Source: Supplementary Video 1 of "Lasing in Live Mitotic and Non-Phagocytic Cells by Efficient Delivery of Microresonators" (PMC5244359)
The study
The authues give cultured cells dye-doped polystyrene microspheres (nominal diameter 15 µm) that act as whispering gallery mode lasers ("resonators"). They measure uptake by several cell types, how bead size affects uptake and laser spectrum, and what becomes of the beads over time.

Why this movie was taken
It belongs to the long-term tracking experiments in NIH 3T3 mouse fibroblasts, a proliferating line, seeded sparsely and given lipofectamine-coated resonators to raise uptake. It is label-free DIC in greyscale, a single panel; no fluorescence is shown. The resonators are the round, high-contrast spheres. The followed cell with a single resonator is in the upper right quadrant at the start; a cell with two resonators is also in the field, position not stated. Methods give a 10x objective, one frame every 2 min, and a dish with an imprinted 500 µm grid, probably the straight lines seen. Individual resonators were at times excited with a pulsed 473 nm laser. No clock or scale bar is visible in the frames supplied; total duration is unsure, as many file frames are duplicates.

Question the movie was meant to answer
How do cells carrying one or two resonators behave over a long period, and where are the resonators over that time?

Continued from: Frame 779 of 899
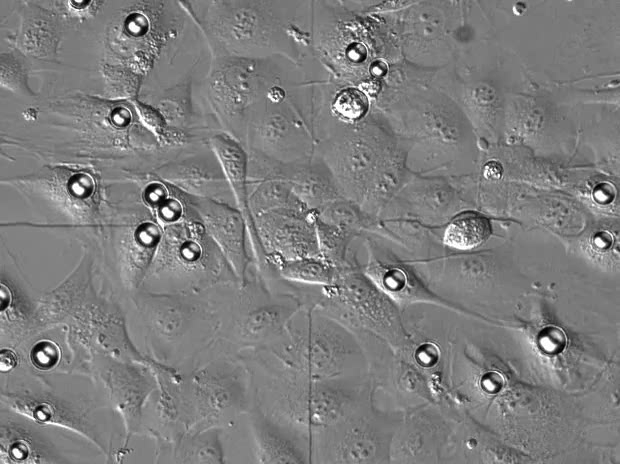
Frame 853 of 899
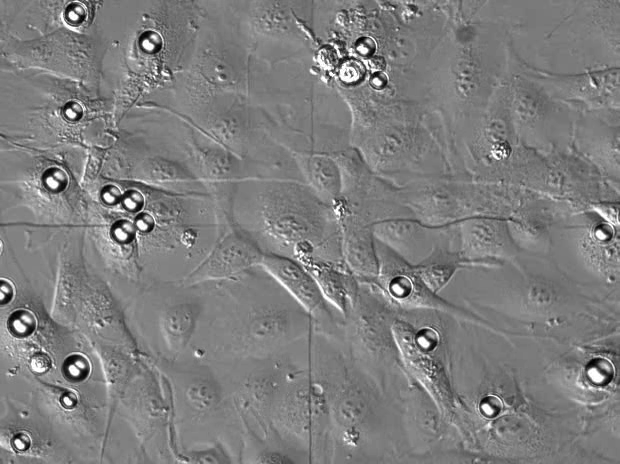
Fibroblasts in the crowded sheet keep dividing, and the smooth dome flagged last time was indeed mitotic: it is two bodies by frame 791 and nearly flat by 804. Three more bead-free cells, one in the lower centre, one below the granular ball and one near the far edge, contract briefly and respread by 853. The one below the ball shows two lobes at 828, so division is likely there; the others are less certain. Near the lower corner, a cell beside two small beads thickens at 816, turns blebby at 828 and is flat by 841, which fits cytokinesis, but neither bead can be assigned to a daughter.

The four resonators tighten into a cluster as the smallest is drawn against its neighbour by 828, leaving its adjacent debris behind. Cells contracting or crawling beneath probably pull on the bead but not the debris.

The granular ball never respreads; it shrinks among more granular bodies, touching both beads, consistent with a dying cell fragmenting.

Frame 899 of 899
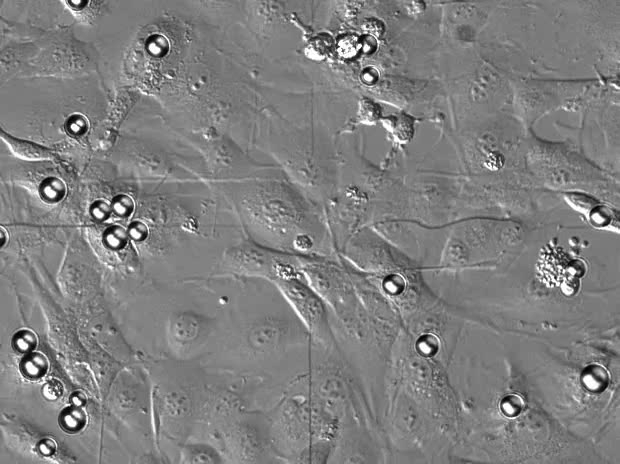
The fibroblasts are still dividing at the end, including one beneath several resonators. Near the lower corner, a broad cell spanning the beads contracts into a smooth dome by frame 868, pulling them together. It stays rounded at 876, then flattens from 884 into slender bodies, leaving two touching pairs with a granular body between. This fits mitosis that split the beads between daughters, although the furrow is unresolved and some beads may only be attached.

A bead-free cell below the granular ball contracts by 891 and is two blebbing bodies on taut retraction fibres by 899, so cytokinesis is under way. Another near the far edge contracts, thickens and respreads within about 25 frames, probably also dividing.

By contrast, a bead host at that edge collapses between 876 and 884 into a coarsely blebbed ball with its resonator on the rim. It neither splits nor respreads, and small vesicles separate by 899, favouring apoptosis. The bead outlasts its host's collapse, while the cluster of four stays together.

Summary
NIH 3T3 fibroblasts crawl by actin-driven protrusion and myosin-driven retraction, and divide by loosening adhesions, contracting, cleaving and respreading. Rigid beads cannot be split or visibly broken down, so cells carry them and pass them on whole. The followed fibroblast rounded around its resonator by frame 19 and cleaved at 27–35, leaving the bead in one daughter. That daughter was tracked continuously, migrating far, until 213. Probably the same bead's host divided again at 219–221 and a third time at 641–645, each time with the bead on one side. Two cells holding two beads divided with one bead going each way (81–111 and 545–565). Bead-bearing and bead-free cells kept dividing, turning a sparse culture into a nearly continuous sheet. Rounding, blebbing and respreading usually took a few tens of frames. Some cells instead became granular balls that never respread, probably dying (after 579; after 879), while beads persisted beside them. Hours were probably skipped near 215, 267 and 387, so frame numbers are safer than elapsed times.

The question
The movie largely answers it. A cell with one resonator migrates and divides, the bead stays with the cell body, and it goes whole to one daughter, apparently through three successive divisions (19–35, 219–249, 633–665). The bead's constant size and path support one lineage, but the recording gaps leave the second and third divisions slightly uncertain. Cells with two resonators carry them together, then can give one to each daughter: in both clear cases the dome enclosed both beads and cleavage passed between them (93–97, 553–561). Beads enclosed by rounded cells favour internalisation (19, 93, 633), but DIC cannot exclude attachment to the surface. Crowding makes many late assignments uncertain.

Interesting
1. Beads may change hosts. Two separate beads became a lasting pair that later lay in one dividing cell (267–300, 545), a resonator slid onto a newly dividing neighbour (679–683), and a cell spread around a bead capped by dead material (265–267). A thin cell owning the beads all along could explain the first. Transfer would undermine beads as permanent tags. Confidence is low; membrane-labelled donor and recipient populations, confocal sections and each bead's laser spectrum would test it.

2. Some fibroblasts divided without rounding fully, keeping long processes anchored (221–226, 257–265, 673). In other cells, retraction fibres guide spindle position and preserve a memory of the interphase shape (PMC7614879), so these processes could guide daughters back along old paths. I am fairly sure of the shape, unsure of its function. Image labelled integrins and chromatin, and cut the processes by laser during mitosis.

3. Beads always ended beside the furrow or parted across it (27, 95, 221, 555, 645). They might be displaced passively, or might shift the spindle and make daughters unequal; bead-bearing daughters often respread more slowly (35–45), but not always (235–239). Clear cases are few, so confidence in any steering is low. Label tubulin, chromatin and membrane, then compare spindle position and daughter volume across bead sizes and bead-free controls.

